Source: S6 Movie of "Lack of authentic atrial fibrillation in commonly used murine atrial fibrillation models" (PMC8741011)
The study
The authors profile several mouse models used to study atrial fibrillation, using ECG, atrial electrograms, histology and optical mapping. One model is a mouse lacking the kinase LKB1 in the heart (LKB1 flox/flox with αMHC-Cre).

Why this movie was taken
It is the control for the same recording in the LKB1-deficient mice. Controls are littermates without Cre. Both atria were isolated and superfused at 37°C with Krebs-Henseleit buffer and the membrane potential dye Di-4-ANEPPS, then filmed with a high-speed camera. The grey image is the tissue; the coloured overlay presumably marks the processed membrane potential signal (excitation), but the paper gives no colour key for the movie. The caption mentions no electrical stimulation for this recording. Single panel; no anatomical part is labelled in the frames. The printed clock runs from 172.750 to 198.600 ms, about 0.55 ms per camera frame. Scale bar 1 mm.

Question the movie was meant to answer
Where and when does electrical excitation appear in isolated control atria, and does its location change over time?

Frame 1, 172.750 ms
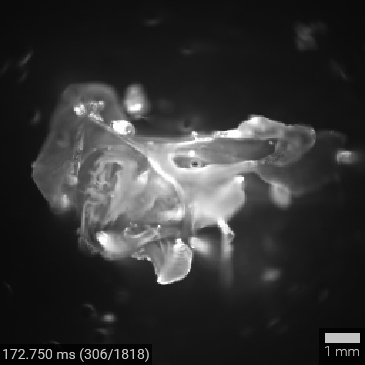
These are both atria of a control mouse heart, two thin-walled chambers joined by a bridge of tissue and kept alive in warm, oxygenated saline without the ventricles. The broader, folded lobe, with its muscular strands and a bright oblique ridge, is probably the right atrium. The strands are probably pectinate muscle, which meets the crista terminalis; the ridge lies on the far side of the smooth wall, toward the bridge, so it is perhaps the septal border. The elongated lobe across the bridge is then probably the left atrium, though nothing here is labelled.

In a normal mouse heart, sinoatrial node cells lie between the venae cavae and between the crista and the septum (PMC6698704). They depolarise on their own, through HCN "funny" current and calcium cycling, until they fire. Sodium current then drives the upstroke in atrial myocytes, and connexin gap junctions pass it from cell to cell, so one wavefront crosses both atria. Di-4-ANEPPS in the membranes reports that voltage change. With LKB1 intact, the question is whether excitation starts at one site and spreads in order, the baseline for judging the LKB1-deficient atria.

At this moment no excitation is marked anywhere on either chamber, so the myocytes are probably at rest between beats. The grey brightness reflects dye loading and tissue thickness rather than voltage, and subthreshold pacemaker depolarisation could be under way without being detected.

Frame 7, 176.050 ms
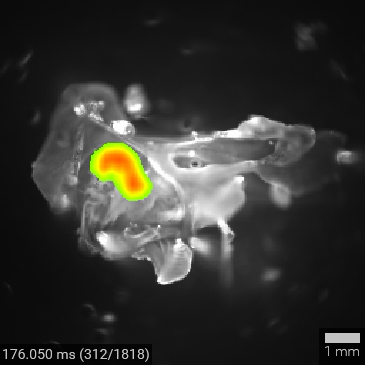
Excitation has begun in the presumed right atrium, in the smooth wall between the muscular strands and the oblique ridge. In mice the sinoatrial node lies between the crista terminalis and the septum (PMC6698704), so if the strands mark the crista side and the ridge the septal side, this fits a beat arising in or near the node, although an ectopic focus there would look similar.

The first marked tissue, at 174.950 ms, is already a strip about 1.3 mm long. Pacemaker cells may have fired a little earlier, their slow, small calcium-driven upstroke staying below the display threshold until enough atrial myocytes joined in. Smoothing could also widen the strip.

Over the next 1.1 ms the signal strengthens inside the strip, presumably as sodium current drives the upstroke, while its border recruits neighbouring myocytes, probably through gap junctions. It advances farthest toward the muscular strands, roughly 0.7 mm, and only about 0.2 mm toward the ridge, suggesting conduction favours some directions, perhaps along fibres. The other atrium remains unmarked, so this beat starts at one site.

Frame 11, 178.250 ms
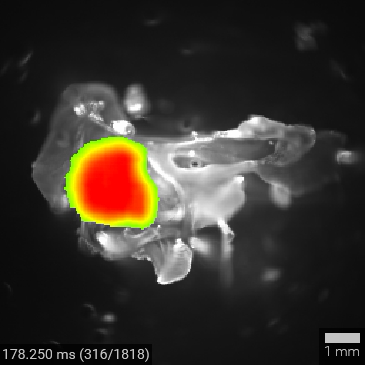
The beat has become a propagating wave that is activating much of the presumed right atrium. The activated area nearly triples in 2.2 ms, and its early core stays strongly marked, so those myocytes remain depolarised while sodium current and gap-junction coupling probably bring their neighbours to threshold.

The front advances about 0.7 mm toward the free outer wall and 1.2 mm or more into the muscular strands. That is apparently 0.3–0.6 m/s, plausible for healthy mouse atrium. The fastest advance fills the strip's concave side, where converging currents, favourable fibre direction or display smoothing could all contribute.

At the ridge the front behaves differently along its length. It already overlies the ridge's upper end, but in front of the middle the border barely moves, leaving a notch, which strengthens the earlier hint of uneven conduction. In the rabbit, a zone between the sinus node and the septum blocks conduction (PMC4224508), so something similar is possible here. The lower border flattens abruptly, perhaps at the edge of excitable muscle or of the analysed area. The other atrium is still unmarked.

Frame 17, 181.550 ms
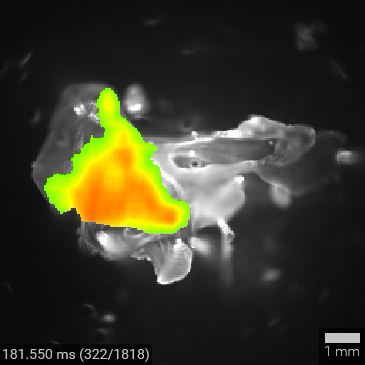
The wave is now splitting into preferred paths while the myocytes behind it probably begin to repolarise. One tongue runs about 1.4 mm up the edge of the presumed right atrium, mostly in the last 2 ms (roughly 0.6 m/s). A second extends about 0.9 mm to the lower end of the oblique ridge. The outer wall advances less, with a late outward bulge. Aligned muscle bundles could guide these tongues, as end-to-end coupling favours conduction along fibres.

The notch fills, and the front now covers the ridge's upper half and passes it by up to about 0.4 mm, while along the lower half it stops at or before the ridge. In front of the ridge's middle it took about 4.4 ms to cover the last 0.3 mm (apparently below 0.1 m/s). Tissue there was therefore delayed rather than permanently blocked, though weak signal over the bright ridge could exaggerate the delay. The lower border stays fixed, supporting a tissue or analysis limit.

The early signal falls steadily from 178.8 ms, with a weak patch inside early-activated tissue. This fits the early repolarisation of mouse atrium, where transient outward and ultrarapid potassium currents are strong, although signal processing could contribute. The other atrium remains unmarked.

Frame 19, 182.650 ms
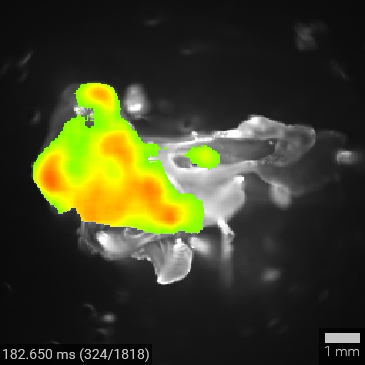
Excitation now appears in the second chamber while the presumed right atrium completes its activation. A patch about 1 mm long is marked in the near end of the presumed left atrium, some 7.7 ms after the first marked site, with about 0.5 mm of unmarked tissue between it and the right atrial wave. The wave is just reaching the bridge, so this is probably a breakthrough: fibres such as Bachmann's bundle may carry the impulse deep in the bridge, or through thick tissue whose signal stays below threshold. An independent left atrial focus cannot be excluded.

In the first atrium, the outer wall fills and peaks, and the upper tongue curls along the top margin. The fronts merge over roughly 1 mm in 1.1 ms, apparently faster than before, perhaps because they converge. The lower tongue passes the ridge's end by 0.4 mm, offering a second possible route across. The early core keeps fading as peaks move outward, supporting repolarisation behind the front.

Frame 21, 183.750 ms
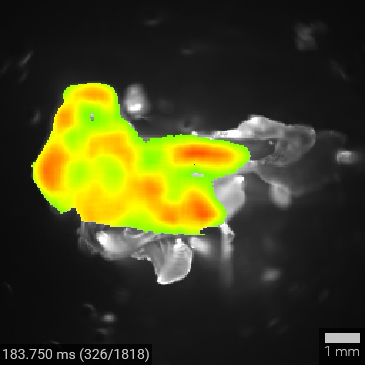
The impulse has crossed between the chambers and now runs along the presumed left atrium, while the right atrium is almost completely activated. The bridge gap is filled within 0.55 ms, and the left atrial patch strengthens and lengthens away from the bridge by about 0.85 mm in 1.1 ms (apparently 0.7–0.8 m/s). This speed and narrow, lengthwise shape suggest conduction along aligned muscle.

The joining of the two marked areas makes a breakthrough from the right atrium more likely than an independent left focus. The bridge is marked later and more weakly than the patch beyond it, as if its thick or brightly stained tissue hides part of the voltage signal, though two meeting fronts would also fill it.

The lower tongue advances another 0.65 mm and peaks near its tip, so a second route between the chambers remains possible. The right atrium's last outer corner has also fired, about 8–9 ms after the first marked site, while its interior keeps weakening, consistent with repolarisation. The far left atrium is still unmarked.

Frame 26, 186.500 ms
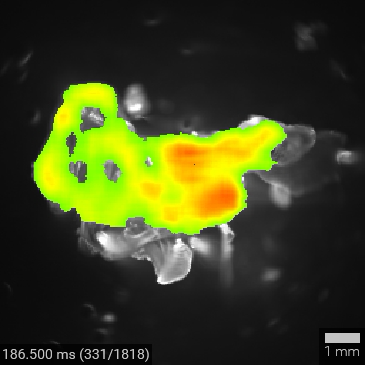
The impulse is pushing into the outer part of the presumed left atrium while much of the first chamber begins to repolarise. The left front advances about 1 mm in 2.75 ms (roughly 0.4 m/s on average), slower than its initial run. It nearly stalls around 185 ms, then quickens along the bright upper rim. Probably the front had to turn or load more muscle where the narrow strand opens into the folded auricle, though weak signal there could mimic delay. The faint far end remains unmarked.

The lower front advances another 0.6 mm, stops at the tissue edge and joins the left atrial activation. Two merging fronts would be extinguished by refractory tissue behind each.

In the right atrium, scattered interior patches fall below the display threshold, two from 185.4 ms in the central wall, 8–10 ms after they fired. The strip that fired first is still almost entirely marked, so recovery does not simply follow firing order. The late-firing outer wall fades but stays marked. Patchy thresholds partly reflect local signal strength, and full repolarisation probably takes longer.

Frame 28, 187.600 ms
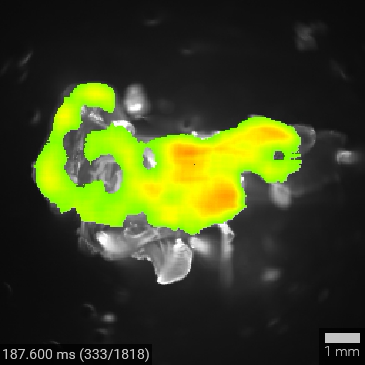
The impulse has nearly finished activating the marked part of the presumed left atrium, while recovery joins up through the first chamber. The auricle fills along both edges. The lower front covers about 0.7 mm in 1.1 ms (roughly 0.6 m/s) and the upper about 0.4 mm, and they close around a central bay until only a small gap, about 0.3 mm, remains. Thicker muscle along the edges may carry the impulse ahead of a thin middle wall, although weak dye signal there could mimic delay. The earlier near-stall was therefore not a block. The outermost tip is still unmarked.

Behind the front, the left atrial and lower peaks already fade, probably as potassium currents begin repolarisation.

In the right atrium, the separate interior patches merge into one channel, with the later-firing outer wall on one side and the first-fired strip, still about 95% marked, on the other. This curved outline could suggest re-entry, but no front enters the recovered channel and the surrounding signal is weakening, so recovery at different rates fits better. A gap widening over the middle of the ridge, where the signal was always weak, probably reflects an early fall below threshold.

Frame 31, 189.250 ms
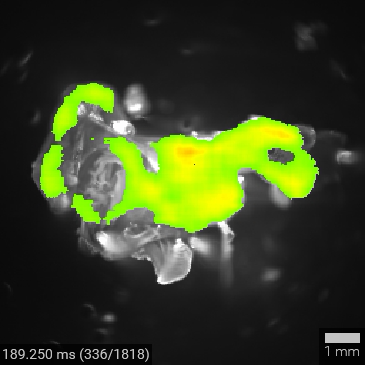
Activation is reaching its last marked territory in the presumed left atrium while the rest of both chambers moves into repolarisation. The lower auricular front advances about 0.6 mm toward the tip, mostly by 188.7 ms, nearly 14 ms after the first marked site, and then strengthens as its myocytes probably complete their upstroke. The upper edge barely advances.

The small central gap narrows to about 0.2 mm at 188.15 ms, then widens to about 0.7 mm, so weak signal from thin or poorly stained wall, perhaps already fading, now seems likelier than delayed activation.

In the right atrium, the recovered channel spreads across the interior and then cuts the late-firing outer wall into three shrinking pieces. The first-fired strip stands out by staying about 85% marked, while muscle beside it that fired only 1–3 ms later is down to a third. Long action potentials are expected of sinus node cells, so this supports a pacemaker origin, though a stronger signal would also last longer above threshold. No front enters the recovered tissue, further weakening the re-entry reading. Peaks near the bridge, in the lower wall and in the left atrium fade together, consistent with potassium currents outlasting inward current. The gap over the ridge keeps widening and opens to the upper edge.

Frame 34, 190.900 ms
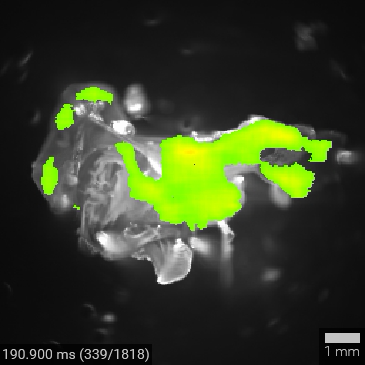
Recovery now dominates both chambers. In the presumed right atrium, the late-firing outer wall keeps only three small islands and a speck: its lower island breaks up by 190.35 ms and the upper one splits. The band beside the ridge loses its lower arm, about 1 mm, within 0.55 ms. Repolarisation needs no conducted front; neighbouring myocytes can drop below threshold almost together as potassium currents outlast inward current.

What remains of that band's upper part is largely the strip where the beat began, still about 73% marked 16 ms after firing, when nearly all the neighbouring early-firing muscle is clear. In isolated mouse cells, sinus node action potentials last about four times as long as right atrial ones at half repolarisation (PMC3471891), so nodal tissue is a good explanation.

In the presumed left atrium, peaks fade, the strand's lower margin loses signal, and the central gap lengthens to about 1.4 mm, nearly isolating the lower auricle. Having fired later, this chamber stays more extensively marked.

A patch reaches about 0.8 mm beyond the upper auricular edge, almost 16 ms after the first marked site. Late activation of the thin tip is possible, but its outline jumps between frames over very faint tissue, so noise or movement is equally plausible. No front re-enters recovered muscle.

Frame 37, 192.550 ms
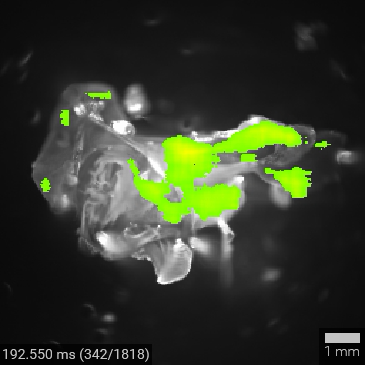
Both chambers are still repolarising, and the loss of signal now breaks the presumed left atrium into pieces. The unmarked bay between the strand and the lower wall deepens by about 0.8 mm toward the bridge in the last 0.55 ms, apparently 1.5 m/s. That is faster than this beat's activation front, so these myocytes probably fell below threshold almost together. The strand's lower half drops out, and the lower auricle becomes a shrinking island.

Recovery does not simply repeat activation order in this chamber either. Muscle near the bridge, among the first left atrial tissue to fire, remains strongest, while late-firing auricle fades. In mouse left atrium the posterior wall has longer action potentials than the appendage (PMC4858288), which could explain this if the bridge side is posterior wall; thicker, higher-signal muscle could too.

The patch beyond the upper auricle collapses to specks within 1.65 ms, whereas neighbouring muscle stayed marked much longer, making noise or movement likelier than late activation.

In the right atrium, the outer islands dwindle and the first-fired strip finally recovers, falling from about two-thirds to one-third marked in the last 0.55 ms, roughly 17 ms after it fired. A persistent hole opens near the ridge's lower end. No new front appears.

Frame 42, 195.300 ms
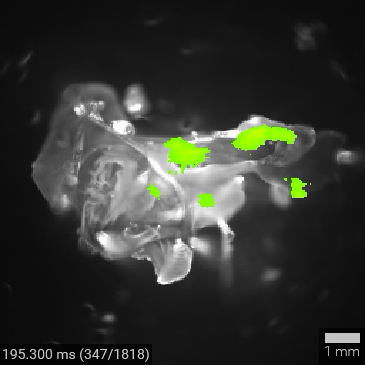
Recovery is nearly complete at this display threshold, leaving separate patches in the last muscle to repolarise. The right atrium's outer wall clears by 194.75 ms after staying marked for roughly 5–10 ms at any one place. The strip that fired first, 7–8 ms before that wall, clears at about the same time, having stayed marked for about 18 ms at its typical point. Measured to half of its own peak, its signal also lasts longer, about 12 ms against 8 ms in muscle firing just after it, so strength alone does not explain the difference. In that chamber, recovery order therefore does not follow firing order, and the longest action potentials seem to lie where the beat began, as expected of sinus node tissue. Only a small remnant survives near the strip's lower end.

The lower wall separates from the bridge, then shrinks from about 1.4 to 0.6 mm within 0.55 ms. Such a collapse suggests coupled myocytes crossing the threshold together as potassium currents repolarise them.

The left atrial strand loses its middle, separating muscle near the bridge from the upper auricle. The bridge-side peak now fades faster, and the upper auricle persists at least as strongly. The bridge-side patch, marked for over 12 ms, may have longer action potentials or stronger signal. No front enters recovered tissue; unmarked myocytes may still be partly depolarised.

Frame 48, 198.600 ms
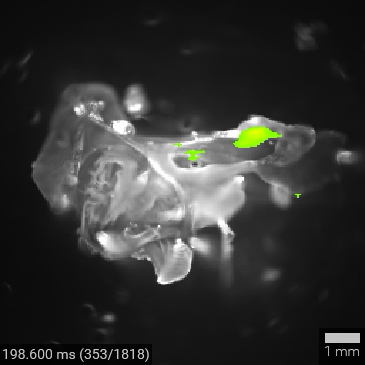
The beat is ending. The presumed right atrium has no marked tissue from 196.95 ms, 22 ms after its first excitation, when the lower wall's last patch has also gone. Bridge-side left atrial muscle breaks from a 1.3 mm patch into fragments, so its persistence was modest.

The upper auricle is the exception: its patch shortens from about 1.8 to 1.3 mm, but its core holds and slightly strengthens at the end. A new beat or re-entry should recruit neighbours, whereas this patch spreads nowhere. Locally longer action potentials are possible, but contraction could also distort the dye signal beside the adjacent bright rim; the grey picture is one fixed image, so movement cannot be checked. The lower auricular remnant flickers over faint tissue, making its recovery time unreliable.

Overall, this control beat starts at one right atrial site, crosses to the left and dies out without visible re-entry, and the tissue that fired first is among the last of the right atrium to recover. One beat cannot show whether the origin moves between beats, and loss of marking does not prove full repolarisation.

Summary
An isolated control heart's atria fire one beat and largely recover, without visible re-entry. Normally sinoatrial pacemaker cells fire spontaneously, sodium current drives the atrial upstroke, and gap junctions pass it on. Here both chambers are unmarked at 172.750 ms. Excitation appears at 174.950 ms as a strip between the muscular strands and the oblique ridge of the presumed right atrium, fitting an origin in or near the sinoatrial node. The wave spreads at roughly 0.3–0.6 m/s but is held up at the middle of the ridge, sending tongues along the upper edge and toward the ridge's lower end by 181.550 ms. It appears in the presumed left atrium at 182.650 ms and nearly fills the right by 183.750 ms. The left auricle's last reliably marked wall fires around 188.7 ms. Much right atrial muscle fades after about 10 ms, probably as potassium currents repolarise myocytes, but the first-fired strip stays marked for about 18 ms and clears together with the late-firing outer wall. Right atrial signal is gone by 196.950 ms. At 198.600 ms only a left auricular patch and specks remain. Falling below the display threshold does not prove full repolarisation.

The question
Partly answered. For this beat, excitation clearly starts at one site, in the right atrial wall beside the ridge at 174.950 ms, and the excited region then moves in order: across the right atrium (176.050–181.550 ms), into the left (182.650–183.750 ms) and out along the left auricle (to about 188.7 ms). The left atrial patch at 182.650 ms briefly looks separate but joins the right atrial wave within 1.1 ms, so a second focus is unlikely though not excluded. Whether the origin shifts between beats is not answered, because only one beat is shown. The printed counter (frames 306–353 of 1818) suggests a roughly 1 s recording that could contain more beats. Sinus node identity is inferred from position and from the strip's long signal.

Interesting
1. Conduction is delayed at the middle of the ridge: the last 0.3 mm before it takes about 4.4 ms (176.6–181.0 ms), while the wave crosses its upper half and a tongue reaches its lower end. The ridge could be a partial barrier like the block zone between node and septum in the rabbit (PMC4224508), or its weak signal could exaggerate the delay. Confidence is moderate for the delay, low for its cause. Pacing from either side, then staining HCN4, connexins and fibre direction, would test this.

2. The left atrium lights up about 0.5 mm ahead of the marked wave (182.650 ms), and a lower front joins later. This could mean two interatrial routes, one hidden in the bridge; in mouse atria, cutting Bachmann's bundle delays the left atrium (PMC13314122). Confidence is moderate. Cutting the bridge or the lower path separately, or mapping both surfaces, would tell.

3. The strip that fires first is among the last right atrial tissue to recover. Its signal lasts about 12 ms at half its own peak, against 8 ms in muscle that fires just after it. Isolated mouse sinus node cells have much longer action potentials than right atrial cells (PMC3471891), so this may mark the node, and long refractoriness there could shield it from returning waves. Confidence is moderate for the difference, low for the cause, since display clipping and movement could contribute. Microelectrodes in the strip, HCN4 staining and a repeat with blebbistatin would test it.

